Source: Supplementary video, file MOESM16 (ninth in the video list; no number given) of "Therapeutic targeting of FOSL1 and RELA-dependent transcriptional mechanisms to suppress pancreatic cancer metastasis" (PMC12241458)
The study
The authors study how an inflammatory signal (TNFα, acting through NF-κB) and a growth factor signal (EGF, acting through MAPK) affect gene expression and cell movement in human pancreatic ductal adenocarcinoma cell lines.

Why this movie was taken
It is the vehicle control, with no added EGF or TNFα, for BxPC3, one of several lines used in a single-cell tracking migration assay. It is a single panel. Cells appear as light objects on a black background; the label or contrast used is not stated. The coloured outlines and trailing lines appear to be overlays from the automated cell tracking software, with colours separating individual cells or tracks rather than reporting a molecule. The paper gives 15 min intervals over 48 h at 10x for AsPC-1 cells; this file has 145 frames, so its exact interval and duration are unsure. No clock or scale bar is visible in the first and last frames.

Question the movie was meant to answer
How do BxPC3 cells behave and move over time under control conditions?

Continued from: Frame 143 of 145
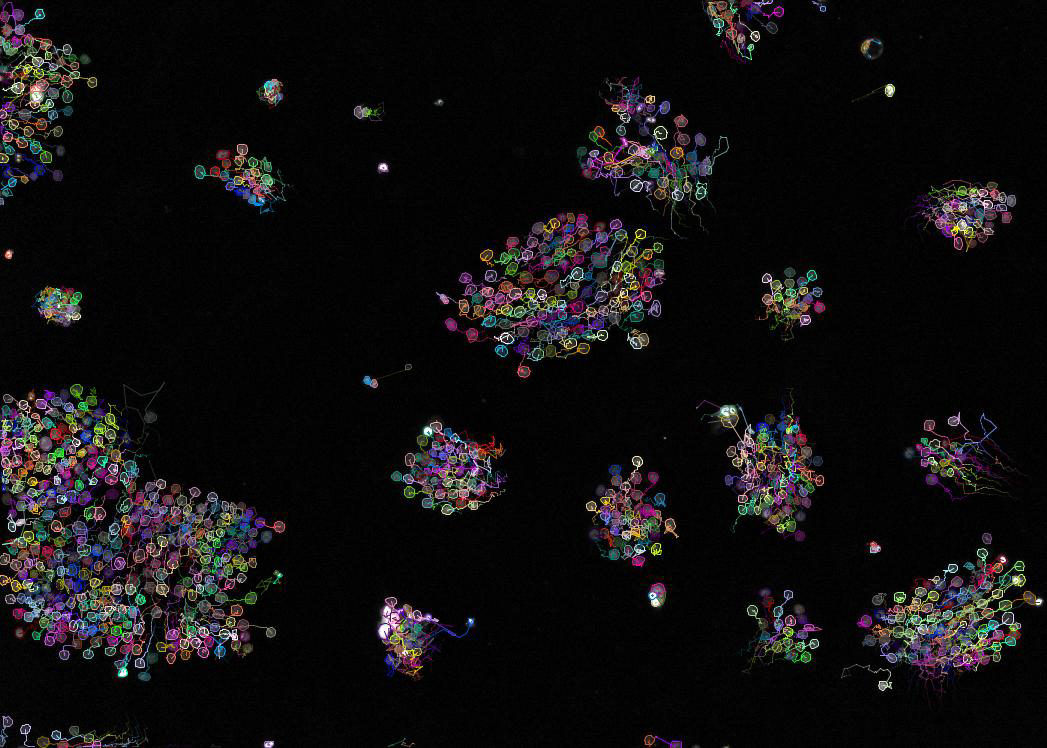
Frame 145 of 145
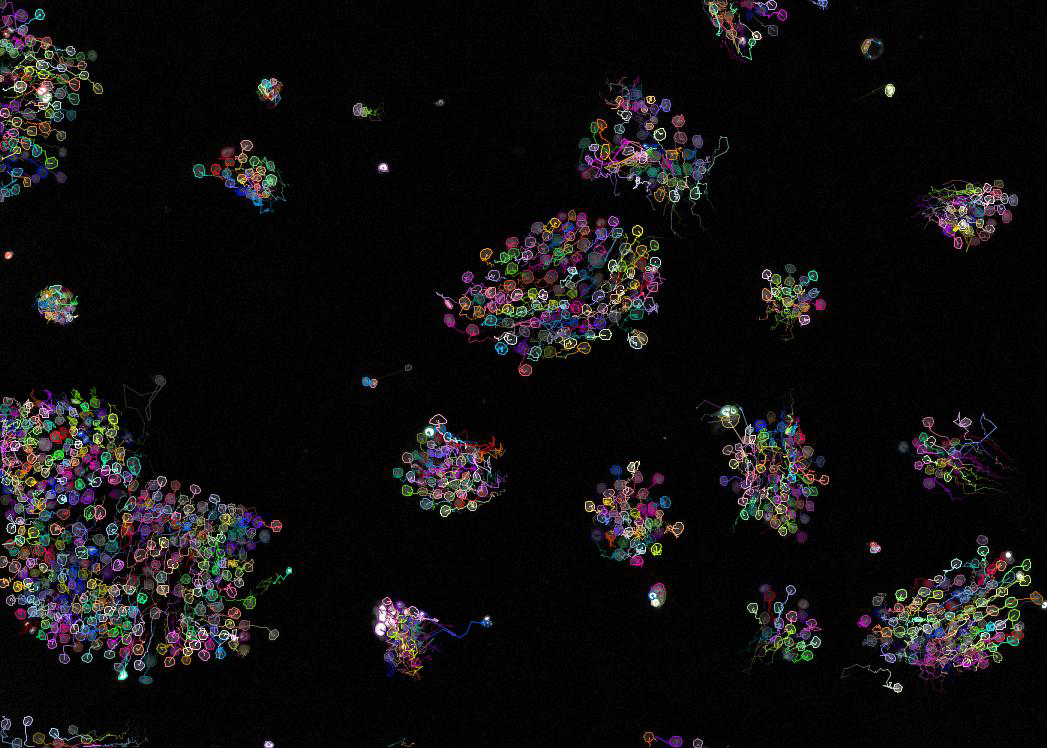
Over these last two steps the islands barely change, while the cells that have slipped free keep moving, which fits junctions slowing individual cells rather than a lack of motility machinery. The leaver from the bright lower cluster extends its run away from it, and a small bright cell beside the right flank of the large left island also moves outward. The faint single above that island's notch travels fastest, doubling back along its zigzag path. Its changes of direction suggest crawling with poorly sustained polarity, though passive movement of a weakly attached cell is possible. The single below the lower-right sheet moves along beneath its margin without joining it.

No island merges or splits in this short interval, and most immobile bright singles stay put. The control therefore ends with motility unfinished: under vehicle alone, BxPC3 cells have built larger, still-separate islands by joining and dividing, while shedding a few wanderers. Comparison with EGF- or TNFα-treated cells is needed to show whether either signal shifts that balance.

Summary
BxPC3 cells moved mainly as cohesive, reshaping islands, and multiplied, without added EGF or TNFα. In other work, these cells carry E-cadherin at their boundaries and grow tightly apposed (PMC9028873); this movie shows only the resulting motion, probably of nuclei. I give times as frames because the interval is unconfirmed: 15 min per frame would make about 36 h, but the AsPC-1 vehicle file has 97 frames, which over the stated 48 h would be 30 min each, and that interval would make this movie 72 h.

Small groups joined larger islands by frames 19–37, while most cells shuffled locally. One island switched to rapid collective travel by frame 55. Neighbouring islands bridged, then compacted by frame 73, and larger ones had grown outward by frame 88. Arms reached neighbours and whole groups redirected after contact during frames 102–125. By frame 145, the large left island filled much of the lower left, another had entered at the left edge, and a few cells had slipped free.

Division is a main source of growth. Isolated cells visibly split in two near frames 12, 18, 29 and 113. A compact island right of centre rose from five nuclei to about twenty with no visible recruitment, roughly two doublings. A rough automated count for the whole field rose about fourfold, from some 200, partly through islands entering at the edges.

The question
Under vehicle, BxPC3 cells are motile but mostly move together: islands shuffle, travel in bursts, extend arms, merge and grow by division, with occasional escape and reversals. Frames 55, 88 and 125 show collective travel and growth; frames 73, 102 and 113 show contact and merging; frame 145 shows persistent islands and stray cells. Most bright singles stay nearly still, yet one of them divides at frame 113; several jump passively together at frame 78.

The movie answers the question partly. The behaviour is clear, but speed and persistence cannot be calibrated without a scale and a sure interval. Crowding, possible tracking swaps and a single field limit single-cell conclusions. It cannot show which pathway drives basal motility or how EGF or TNFα changes it.

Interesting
First, contact appears to repolarise whole islands (frames 55 and 113), and either partner may do the travelling: a sheet reaches a still group and a satellite streams into a larger island, both by frame 125. Junctional pull may align followers, or an attractant may guide approach. I am moderately sure of the association, but not its cause. Traction-force imaging, E-cadherin blockade and medium flow would help separate these explanations.

Second, compact groups can unfold into motile sheets: the right-of-centre island does so between frames 88 and 145, and a bright cluster below the large left island by frame 125. This could mark delayed substrate adhesion or loss of contractile tension. I am confident of the unfolding, unsure of its trigger. Image membranes, focal adhesions and a viability dye; vary matrix coating and inhibit myosin.

Third, island growth tracks cell number: from frame 73 to 88 the central island gains roughly a quarter more nuclei while their spacing rises only slightly. Division may therefore push islands outward, although automated counts in crowded islands are approximate. A nuclear reporter with mitotic arrest would test whether spreading needs division.

